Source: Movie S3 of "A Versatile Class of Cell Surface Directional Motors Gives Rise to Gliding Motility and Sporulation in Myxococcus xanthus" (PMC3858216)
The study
The authors induce M. xanthus to sporulate by adding glycerol (0.5 M), which makes the rod-shaped cells round up and build a carbohydrate spore coat. They image live cells held in a flow chamber to ask what the Nfs proteins, which are needed for sporulation, do at the cell surface.

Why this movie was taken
It is a drug-treatment experiment. The cell carries a functional NfsD-mCherry fusion, which reports where the Nfs protein NfsD is. It is treated with CCCP (1 mM), which collapses the proton motive force. The cell was imaged about 4 h into sporulation. Single greyscale panel; it appears to combine a transmitted-light view of the cell (dark, round) with mCherry signal (bright), but the paper does not state this. The movie is accelerated 480 times; the frame interval, scale and exact time of CCCP addition relative to the first frame are not given, and no clock or scale bar is visible.

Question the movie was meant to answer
How does the NfsD-mCherry signal behave over time, in position and appearance, in a sporulating cell exposed to CCCP?

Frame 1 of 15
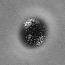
This Myxococcus xanthus cell is partway through glycerol-induced sporulation: it has lost its rod shape and is now a nearly round, slightly oval body, as expected about 4 h after induction. At this stage such cells are known to be assembling a carbohydrate coat outside the outer membrane, and they need the Nfs proteins to turn that material into a compact, rigid shell. The Nfs proteins are envelope components related to the Glt proteins of the gliding machinery. Gliding is driven by AglRQS, an inner-membrane motor of the flagellar-stator family that runs on proton flow. Nfs could therefore be coupled to the same motor and be carried along the cell surface as the coat is built. CCCP tests this by letting protons leak across the membrane: transport that depends on the proton motive force should stall, while passive diffusion need not.

NfsD-mCherry is unevenly distributed here, with a strong patch at one edge of the cell, a weaker one roughly opposite, and faint signal between them. This suggests clustering in the envelope, though the fine speckle is probably too affected by image processing to count as single complexes. One frame cannot show whether the clusters move, or whether CCCP has already taken effect.

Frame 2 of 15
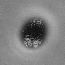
NfsD-mCherry has changed position in the envelope, so at this point the protein does not look locked in place. Two groups still lie on roughly opposite sides of the cell, but the strong patch has left its edge. The brightest signal now spans a broad stretch of the periphery about 140° away from where that patch was, and a weaker group lies about 45° from it. Either both groups advanced about an eighth of a turn in the same sense, clockwise as viewed, and swapped relative brightness, or they went more than a third of a turn the other way. One interval cannot decide between these.

If proton flow still powers the AglRQS motor, Nfs complexes could be carried around the surface, and CCCP would not yet have acted fully. The cell keeps its size, and its slight long axis still points the same way, which argues against the whole cell having rolled in the plane of view. Diffusion, tumbling about that long axis, or clusters moving in and out of focus could still contribute. The next frames should show whether the shifting continues or stops.

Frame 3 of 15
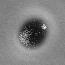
NfsD-mCherry is still being redistributed around the envelope, so the protein is not yet held in place. Both groups now lie about 40° from where they were, displaced clockwise and still on opposite sides of the cell. That matches the eighth-of-a-turn reading of the previous interval, so Nfs complexes may be circulating on a shared path, as expected if some proton motive force still drives the AglRQS motor. In the same study's movie of a cell with no stated CCCP treatment, an NfsD cluster also travels clockwise, by about 30–35° per frame on average. A roll of the whole cell in the plane of view is unlikely, because the slightly oval outline has kept its long axis within a few degrees while the signal turned. Tumbling about that axis is not excluded, and independent diffusion explains a coordinated shift less easily.

The groups also differ in form: the formerly weaker one is now a compact, intense focus at the cell edge, while the other remains broad and dispersed along its flank. NfsD may have gathered locally, or that cluster may have come into better focus. CCCP has produced no clear arrest so far.

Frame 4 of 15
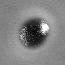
NfsD-mCherry has largely kept its place over this interval: both groups stay on roughly the same sides of the cell, with far less displacement than in the two earlier intervals. What changes is how the signal is shared. The compact focus has become a much larger, saturated patch in the same part of the envelope, while the opposite group has thinned from a broad field to a narrow, dimmer band along its edge.

Slower displacement could be the first sign that CCCP is draining the proton motive force and stalling AglRQS-driven transport, but one quiet interval cannot show arrest. It also gives no support to the steady circulation suggested earlier. NfsD complexes may have accumulated at one site, but the patch could equally have come into focus, and saturation prevents judging how much protein gathered there. New synthesis is an unlikely sole cause, since the opposite group dims. The cell body remains essentially unchanged.

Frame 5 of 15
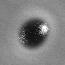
NfsD-mCherry has stayed in place for a second interval running: the intense patch remains on the same flank of the envelope, and the weaker group remains opposite. Neither has moved by more than about 2° around the outline, so neither continued circulation nor an in-plane roll of the cell is apparent. Two quiet intervals after two large shifts fit Nfs transport stalling, as expected if CCCP has drained the proton motive force that AglRQS uses. They are not yet decisive: in the same study's movie of a cell with no stated CCCP treatment, an NfsD cluster also hesitates for about two frames before moving on.

The patch is a little smaller and less saturated, while the opposite group has lost more than half of its signal. NfsD is therefore not steadily accumulating at one site at the other's expense, which weakens that reading of the previous frame. Focus change or photobleaching could dim both groups; loss of protein need not be involved. The cell keeps its oval form, with no sign of collapse or lysis under CCCP.

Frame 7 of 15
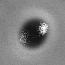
NfsD-mCherry holds its position again: the intense patch stays on the same flank of the envelope and the weaker group stays opposite, with displacements no larger than the jitter between frames. After the early shifts, this longer standstill makes a brief pause less likely. It fits CCCP having drained the proton motive force, so that AglRQS can no longer carry Nfs complexes around the surface. The same study's movie of a cell with no stated CCCP treatment supports this reading: its NfsD cluster hesitates only briefly and goes on to complete more than a full turn around the cell. With one cell of each kind, the link to the drug is still only suggestive.

The patch also stays compact instead of spreading, so NfsD is probably held in clusters, perhaps by partner proteins or the growing coat, and is not diffusing freely. Clustering itself may not need continuous proton flow. Its brightness rose and then fell back over this interval, so bleaching alone cannot explain the fluctuations and focus changes probably add to it. The opposite group stays at its reduced level, which leaves room for bleaching. The ring-like texture within the patch is probably a processing effect, not NfsD structure.

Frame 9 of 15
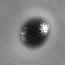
NfsD-mCherry remains arrested: the intense patch keeps its place on the same flank of the envelope and stays compact. The weaker opposite group fades, then brightens slightly farther along the edge, but it shifts back and forth with no sustained direction, so this is not evidence of renewed transport. Focus changes or small local movements of dim clusters could explain it.

The lasting patch supports the idea that NfsD complexes stay assembled, or at least confined, when they are not being transported; free diffusion should have spread the patch. The arrest fits loss of proton flow through AglRQS, but CCCP can also lower ATP by stopping respiration-driven synthesis, so an indirect energy effect is possible. An early roll of the cell in the plane of view that ended as it settled is a poor alternative, because the oval's long axis points the same way now as when the signal was shifting. Tumbling about that axis is harder to exclude. The cell body stays intact, so lysis does not explain the stop.

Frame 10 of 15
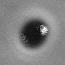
NfsD-mCherry remains arrested on the cell surface. The intense patch is displaced by about 6° along its edge and what is left of the weaker opposite group by about 20°, but in opposite rotational senses, so they are not being carried around the envelope together. The cell outline moves much less than either group, by only about 2% of its diameter, so drift of the whole cell explains little of this. A slight tilt, or a change in which clusters are in focus, fits better, and the opposite group is now so dim that its position is uncertain.

The patch is still compact and slightly less saturated, and the opposite group has lost most of the brightness it had regained, probably through focus as before. NfsD therefore appears to stay confined in a cluster while transport is off, with no sign of dispersal or recovery. This continues to fit sustained loss of the proton motive force that AglRQS would need, although the movie shows only the stop, not its cause.

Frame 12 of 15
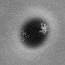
NfsD-mCherry still shows no directed movement around the envelope, so transport remains arrested. The patch and the opposite group both return to about where they were before their last small displacement. The cell outline shifts the same way but less far, so drift accounts for only part of this; relative to the cell body the patch has moved only a few degrees.

The new feature is in the patch itself: after staying compact and saturated at first, it abruptly loses about half of its signal and now appears as several smaller spots with gaps between them. These spots cover nearly the same stretch of the flank as the patch did and keep the same centre, so NfsD has probably not dispersed, and the view that its clusters stay confined still holds. A sudden drop fits a focus change or tilt better than slow diffusion or gradual bleaching, and less saturation could simply reveal clusters that were merged before. The opposite group brightens and then dims again, so there is no sign that NfsD was carried there. The cell remains intact under CCCP.

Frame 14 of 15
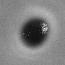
NfsD-mCherry stays arrested on the same flank of the envelope. The main patch is about as bright as in the previous note and only slightly more compact, with gaps still visible in it. The sudden halving of its signal has therefore lasted and was not a passing flicker, so bleaching, a lasting focus change or some loss of the protein from the site could contribute. The patch has kept its centre and has not widened, which continues to favour NfsD being confined when it is not moved, perhaps by partner proteins or the coat, though the movie does not show what holds it.

The opposite group is down to a few faint spots but has not travelled toward the patch, so its dimming gives no sign of transfer; focus or bleaching could explain it. With the cell still intact and no recovery of movement, the lasting stop fits sustained loss of the proton motive force that AglRQS would need, although an indirect energy effect of CCCP remains possible.

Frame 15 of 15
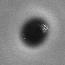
NfsD-mCherry ends the movie still arrested: the main patch occupies the same stretch of envelope as in the previous frame and has not spread along the edge. It has lost about half of its remaining brightness and is slightly smaller; its striped texture is probably a processing effect, so it says nothing about how NfsD is arranged. The opposite group is reduced to one faint spot a little farther along its own edge. With both groups weaker, bleaching or focus is likelier than transfer between them, and NfsD-mCherry also fades strongly in the same study's movie of a cell with no stated CCCP treatment.

Across the movie, NfsD shifted about a quarter turn or more in the first intervals, then stayed put without recovery while the cell remained intact. The other cell's cluster instead goes around more than once in a recording of the same length and speed-up. This fits Nfs transport needing the proton motive force, probably through AglRQS, which is known to drive directed Nfs movement (PMC5349195), with clusters staying confined once the drive is lost. The oval's fixed long axis argues against an in-plane roll as the source of the early shifts. Lower ATP could contribute, and one cell under each condition does not prove the cause.

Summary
Glycerol has turned this *M. xanthus* cell into a nearly round, immature spore. At this stage such cells are known to need Nfs proteins to form a compact, rigid coat. Nfs proteins are related to the Glt gliding proteins (PMC3169522), and the proton-driven AglRQS motor is known to drive directed movement of Nfs, which spreads the coat polymer (PMC5349195, PMC3858215). CCCP lets protons leak across the membrane and should remove that drive.

No clock is given, so times are frame numbers. In frames 1–3, about 4 h into sporulation, two NfsD-mCherry groups on roughly opposite sides of the cell changed position. The simplest reading is about 40–45° clockwise per interval, although the first step could also be a larger move the other way. The main group reached its final flank in frame 3, was a large, saturated patch by frame 4, and stayed within a few degrees of that place to frame 15. Its signal halved abruptly in frame 12 and did not recover, and it halved again in frame 15. The opposite group faded in fits and starts to one faint spot. The cell stayed oval and intact, so lysis does not explain the stop.

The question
NfsD-mCherry shifted around the cell edge in frames 1–3, then stayed essentially fixed to frame 15, clustered, without spreading and without recovery. Its brightness fluctuated and declined, most strongly in the weaker group. The study's movie of an NfsD-mCherry cell with no stated CCCP treatment, with the same number of frames and speed-up, differs clearly: its cluster hesitates for about two frames but travels more than a full turn. A lasting stop therefore fits transport that needs the proton motive force. That signal also fades, so the dimming need not be a CCCP effect. A cell roll in the plane of view is unlikely to explain the early shifts, because the oval's long axis did not turn with the signal; tumbling about that axis is not excluded. The time of CCCP addition is unknown, CCCP can also lower ATP, and one cell under each condition cannot establish the cause. Saturation and focus prevent measuring protein amounts.

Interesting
1. NfsD groups lie on roughly opposite sides of the cell from the first frame, also while they shift (frames 1–15). They could be two separate clusters, or one belt of complexes seen where it crosses the focal plane. I am fairly sure of the arrangement but unsure of its meaning. Three-dimensional super-resolution imaging with a marker of the old poles would distinguish these.

2. The main patch does not spread after movement stops (frames 4–15); its width along the edge stays the same or shrinks, even when it breaks into spots in frame 12. Partner proteins or the coat may hold NfsD. A peptidoglycan anchor is less likely, because glycerol-induced spores degrade nearly all of theirs (PMC13739271), although some may remain at this stage. Confidence is moderate, because focus and brightness vary. Photobleaching half the patch under CCCP, in cells with and without coat synthesis or other Nfs proteins, would test for anchoring.

3. The opposite group nearly disappears while the main patch persists, though dimmer (frames 4–15). Its complexes may disassemble or be less stable, but bleaching of a dimmer group or defocus is at least as likely. Confidence is low. Unsaturated z-stacks with bleaching controls, or photoconverting one group, would show whether protein is lost or exchanged.

